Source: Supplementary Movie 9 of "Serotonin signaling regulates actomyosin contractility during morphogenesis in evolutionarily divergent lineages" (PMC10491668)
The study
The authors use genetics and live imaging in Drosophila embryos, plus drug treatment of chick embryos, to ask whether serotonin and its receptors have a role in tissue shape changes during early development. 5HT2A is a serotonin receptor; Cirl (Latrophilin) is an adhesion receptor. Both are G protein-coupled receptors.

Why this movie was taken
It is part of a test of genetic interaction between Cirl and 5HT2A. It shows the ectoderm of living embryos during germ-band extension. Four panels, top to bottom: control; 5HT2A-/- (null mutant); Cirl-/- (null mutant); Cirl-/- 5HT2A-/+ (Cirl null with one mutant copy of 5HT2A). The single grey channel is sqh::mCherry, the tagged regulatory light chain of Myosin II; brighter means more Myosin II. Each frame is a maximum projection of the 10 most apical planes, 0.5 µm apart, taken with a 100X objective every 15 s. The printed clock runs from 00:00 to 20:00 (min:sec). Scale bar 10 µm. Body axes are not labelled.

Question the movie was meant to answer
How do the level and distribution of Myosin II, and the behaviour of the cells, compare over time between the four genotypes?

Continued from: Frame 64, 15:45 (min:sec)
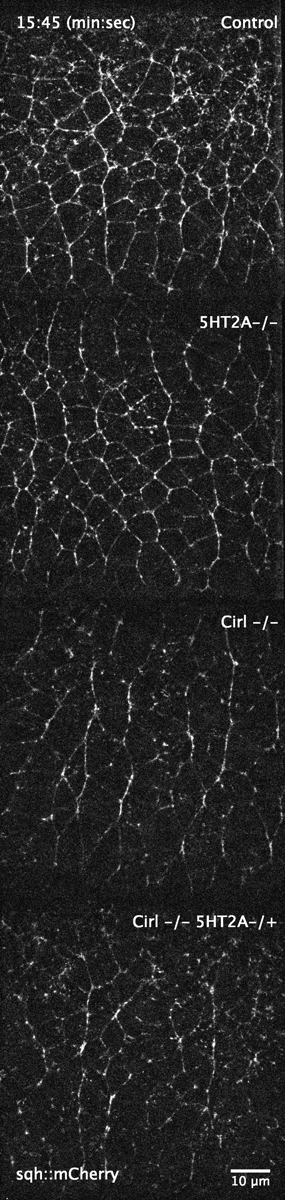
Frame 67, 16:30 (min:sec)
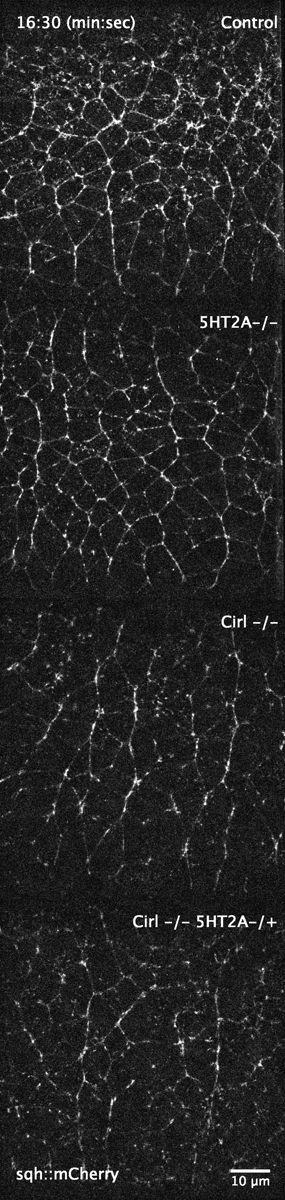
Control cells are moving Myosin II through a node on the main cable. It swells into a dense, branched cluster by 16:00, then thins to leave two separate corners joined by a short edge at 16:30. This fits a brief, local pulse; the edge lies along the cable, so it does not show a completed neighbour exchange. The cable below stays continuous, suggesting sustained tension. On its right, an oblique interface loses Myosin II by 16:15, before apical foci gather over it at 16:30, so medial and junctional pools can trade off in either order.

The 5HT2A-null cell's cluster of foci mostly disperses by 16:15-16:30, while another starts nearby: medial pulses also end without this receptor.

Cirl-null cells thicken one vertical segment, with foci persisting beside it. With one 5HT2A copy also mutant, foci around one cell resolve into a curved outline by 16:15, while the two main cables dim by 16:30, perhaps fluctuation. That sheet has slowed to 1-2 µm of movement, about as much as control.

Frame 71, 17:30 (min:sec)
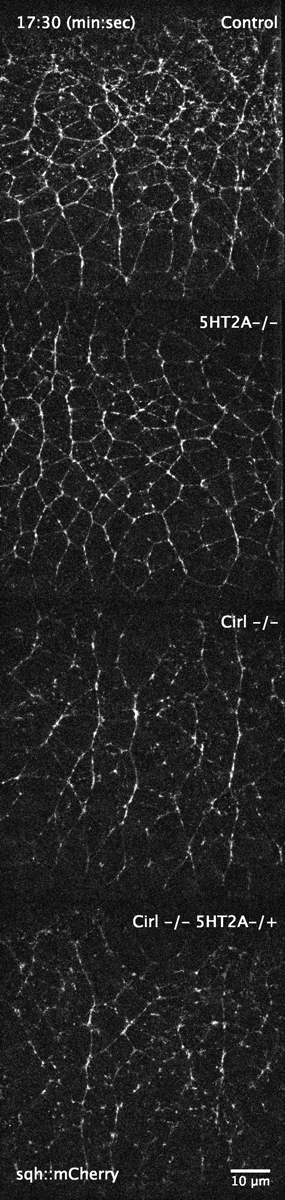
Control cells are assembling a new vertical cable from scattered Myosin II. Foci clustered over one interface between anterior and posterior neighbours condense onto it by 16:45-17:00. By 17:30 they have thinned into a nearly continuous line linking the interfaces above and below, which fits a pulse merging with the cortex, though local turnover is possible. A weaker interface nearby also fills. Another medial pulse compacts at a cell corner by 16:45 and then fades, so not every pulse leaves a stronger junction.

The 5HT2A-null sheet drifts about 1.5 µm farther on one side than the other, again fitting local lengthening, while a beaded vertical cable becomes smoother.

In Cirl-null cells, foci flare beside a long cable at 17:15 and largely vanish by 17:30 as the cable becomes more continuous. With one 5HT2A copy also mutant, the right-hand cable, bright at 16:45, fragments steadily, and the curved outline breaks into beads. Vertical Myosin II across this field is now about a quarter below its level at 10:45, while the Cirl null keeps gaining. Junctional Myosin II may be less persistent here, or the cells now in view may differ.

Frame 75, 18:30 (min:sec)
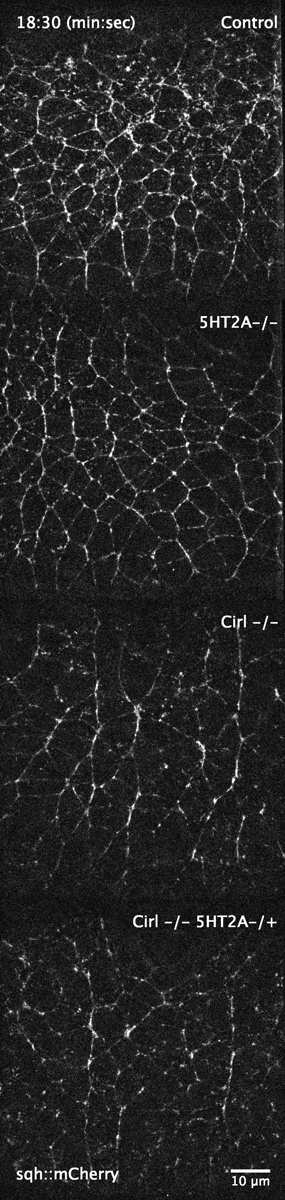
Control cells are repairing a weak step in the main cable. Apical Myosin II gathers beside the step by 18:15 and compacts into a dense node by 18:30, rejoining the upper and lower segments. This fits a medial pulse drawn into the cortex and restoring tension along the line, though recruitment in place is possible. Separate foci among the small cells beside the upper cable persist to 18:30.

5HT2A-null cells lose a cluster of medial foci by 18:15 but keep their beaded cables. The four-way vertex formed by 14:45 stays dense throughout without a new junction opening.

Cirl-null cells repeat the control sequence. Foci along a faint vertical interface thicken into a cluster by 18:00-18:15, then resolve into a smoother curved line, while the long cable beside it develops a gap. Local assembly therefore works without Cirl, at lower overall Myosin II.

With one 5HT2A copy also mutant, the fragmented right-hand cable regains a thin, nearly continuous line by 18:30. Myosin II across the field still falls slightly, so one cable's recovery does not reverse the decline.

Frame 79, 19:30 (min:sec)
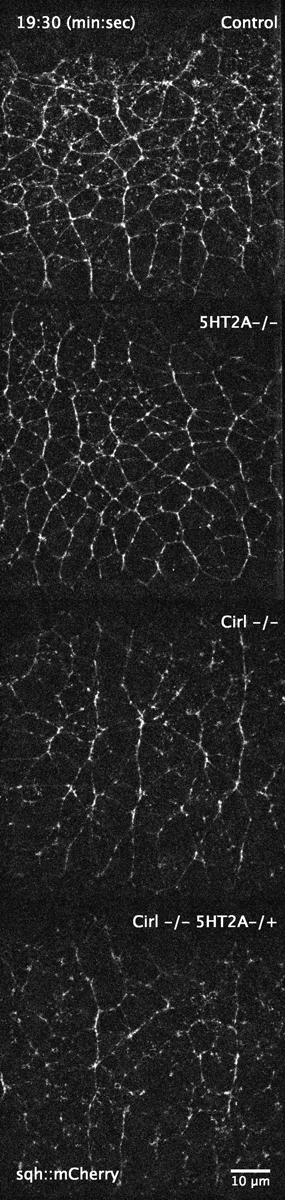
Control cells are rebuilding a multicellular cable by swapping Myosin II between neighbouring interfaces. Below the second vertical cable, scattered apical foci give way to a beaded oblique line by 19:00 and a nearly continuous one by 19:30, joining the upper and lower segments. Meanwhile the oblique interface running to the same lower segment from the main cable dims. The two edges may compete for Myosin II, or tension may favour the continuous line; independent turnover is also possible. The main cable's node shrinks to a compact vertex and the line stays unbroken, so the repair has held for a minute.

5HT2A-null cells gather foci in a small cell between two vertical cables, so pulses restart without this receptor.

Cirl-null cells refill the gap in the long cable, while the neighbouring cable and the curved line become more beaded.

With one 5HT2A copy also mutant, the curved edge first seen at 13:45 has become a straight oblique line: Myosin II gathered in a dense focus spreads along it as it meets the left cable, whose lower part fades. Myosin II is low but still organises across long interfaces, with more of it off the vertical set than in the Cirl null.

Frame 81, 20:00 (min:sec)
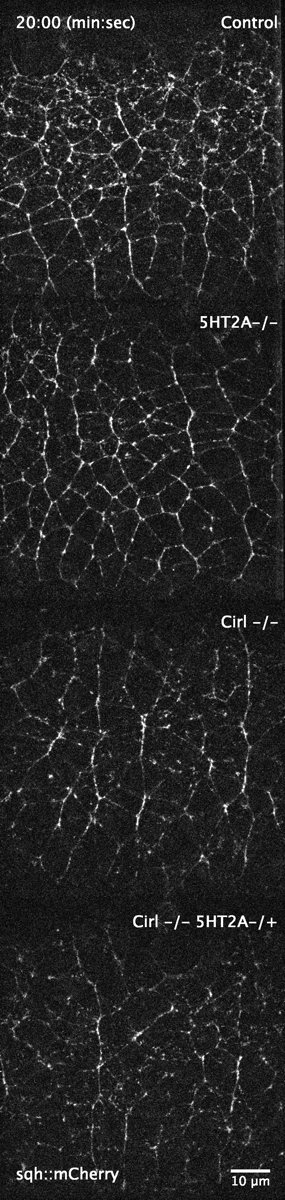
Control cells partly undo their last swap of Myosin II. The oblique line on the second cable, which I called rebuilt at 19:30, thins and becomes beaded by 20:00, while foci reappear along the competing interface from the main cable. That gain was therefore transient. A transverse arc over a large cell also disperses, but the main cable's lower segment stays continuous, so its junctional pool is more stable than these side interfaces.

5HT2A-null cells keep their cables, one thickening. In Cirl-null cells, a star-shaped node loses its arms and its cable fragments, while another long cable persists. With one 5HT2A copy also mutant, the oblique line dims between its ends as the left cable's lower part faintly refills.

The movie ends with Myosin II low in both Cirl-null genotypes, yet still polarised and pulsing. With one 5HT2A copy also mutant it is about a fifth lower than in the Cirl null and less biased to vertical junctions, though control has lost vertical bias too. That sheet moved farthest of all, nearly 60 µm dorsoventrally, so almost none of its first cells remain in view. Different cells or a different stage could explain the gap, and one embryo does not establish a genetic interaction.

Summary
Germ-band cells contract selected junctions with Myosin II, whose medial pulses and junctional cables are known from other work to drive cell neighbour exchange. Control cells began with strong Myosin II, enriched on junctions between anterior and posterior neighbours, and kept a multicellular cable from about 06:45 to 20:00 while foci pulsed over 30-60 s. Pulses often ended as an adjacent junction filled (05:00-05:45, 17:00-17:30). One control exchange ran to completion: a vertical junction shrank to a point by 02:30, and a new transverse one grew to 4 µm between 06:00 and 08:00. 5HT2A-null cells kept polarised but weaker, beaded cables that nearly doubled in Myosin II, became less dorsoventrally stretched, contracted short junctions (09:00-11:00, 14:30) and grew a new transverse junction from 2 to 6 µm (09:15-14:30). Cirl-null cells started with sparse foci, then built long, thin cables that strengthened to 20:00. Cirl-null cells with one mutant 5HT2A copy gained vertical Myosin II until about 10:45, then lost about a third of it.

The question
The movie answers partly. Myosin II is highest in control, lower in the 5HT2A null and lowest in both Cirl-null genotypes. The gap narrows: relative to control, the 5HT2A null rises from about 50 to 80%, the Cirl null from 25 to 60%, and the Cirl null with one mutant 5HT2A copy from 28 to 48%. All four genotypes keep vertical enrichment and medial pulses. Losing one 5HT2A copy in the Cirl null makes no difference to Myosin II level or polarity until about 11:00; from about 12:00 vertical bias is lower, and by 20:00 total Myosin II is about a fifth lower. This sheet also moved most, nearly 60 µm dorsoventrally, so different cells are compared at the end. All four sheets lengthened along the head-tail axis, at about 1.5% per minute in control, 3% in both single nulls and 2% in the last, so less Myosin II did not mean slower extension here. One embryo per genotype, uncertain staging and cells leaving the field prevent a conclusion about genetic interaction.

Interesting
This control may be older than the mutants. It starts near its Myosin II plateau and flows along the head-tail axis, whereas the mutants first move dorsoventrally, as ectoderm does while the mesoderm invaginates (PMC11081494). Control embryos in three other movies of the study start dim, move dorsoventrally and at least roughly double their Myosin II over 20 min. The late rise in Cirl-null cells is therefore probably normal, and Cirl may raise the level reached rather than set its timing or polarity. Embryos aligned to a morphological time zero would test this.

Medial clusters thin as adjacent junctions fill in control (17:00-17:30), the 5HT2A null (13:00-13:30) and the Cirl null (18:00-18:30). Medial flow may therefore feed junctions without either receptor. I am moderately sure of the sequence, not of the transfer. Faster imaging with flow analysis, or photoconverted Myosin II, would separate flow from local recruitment.

Contracted points resolve slowly or not at all: the control one waited over three minutes, and a 5HT2A-null four-way vertex stayed closed from 14:45 to 20:00. New junctions carry little Myosin II, so others may be missed, especially in the Cirl nulls, where no exchange could be followed. Co-imaging E-cadherin would decide.

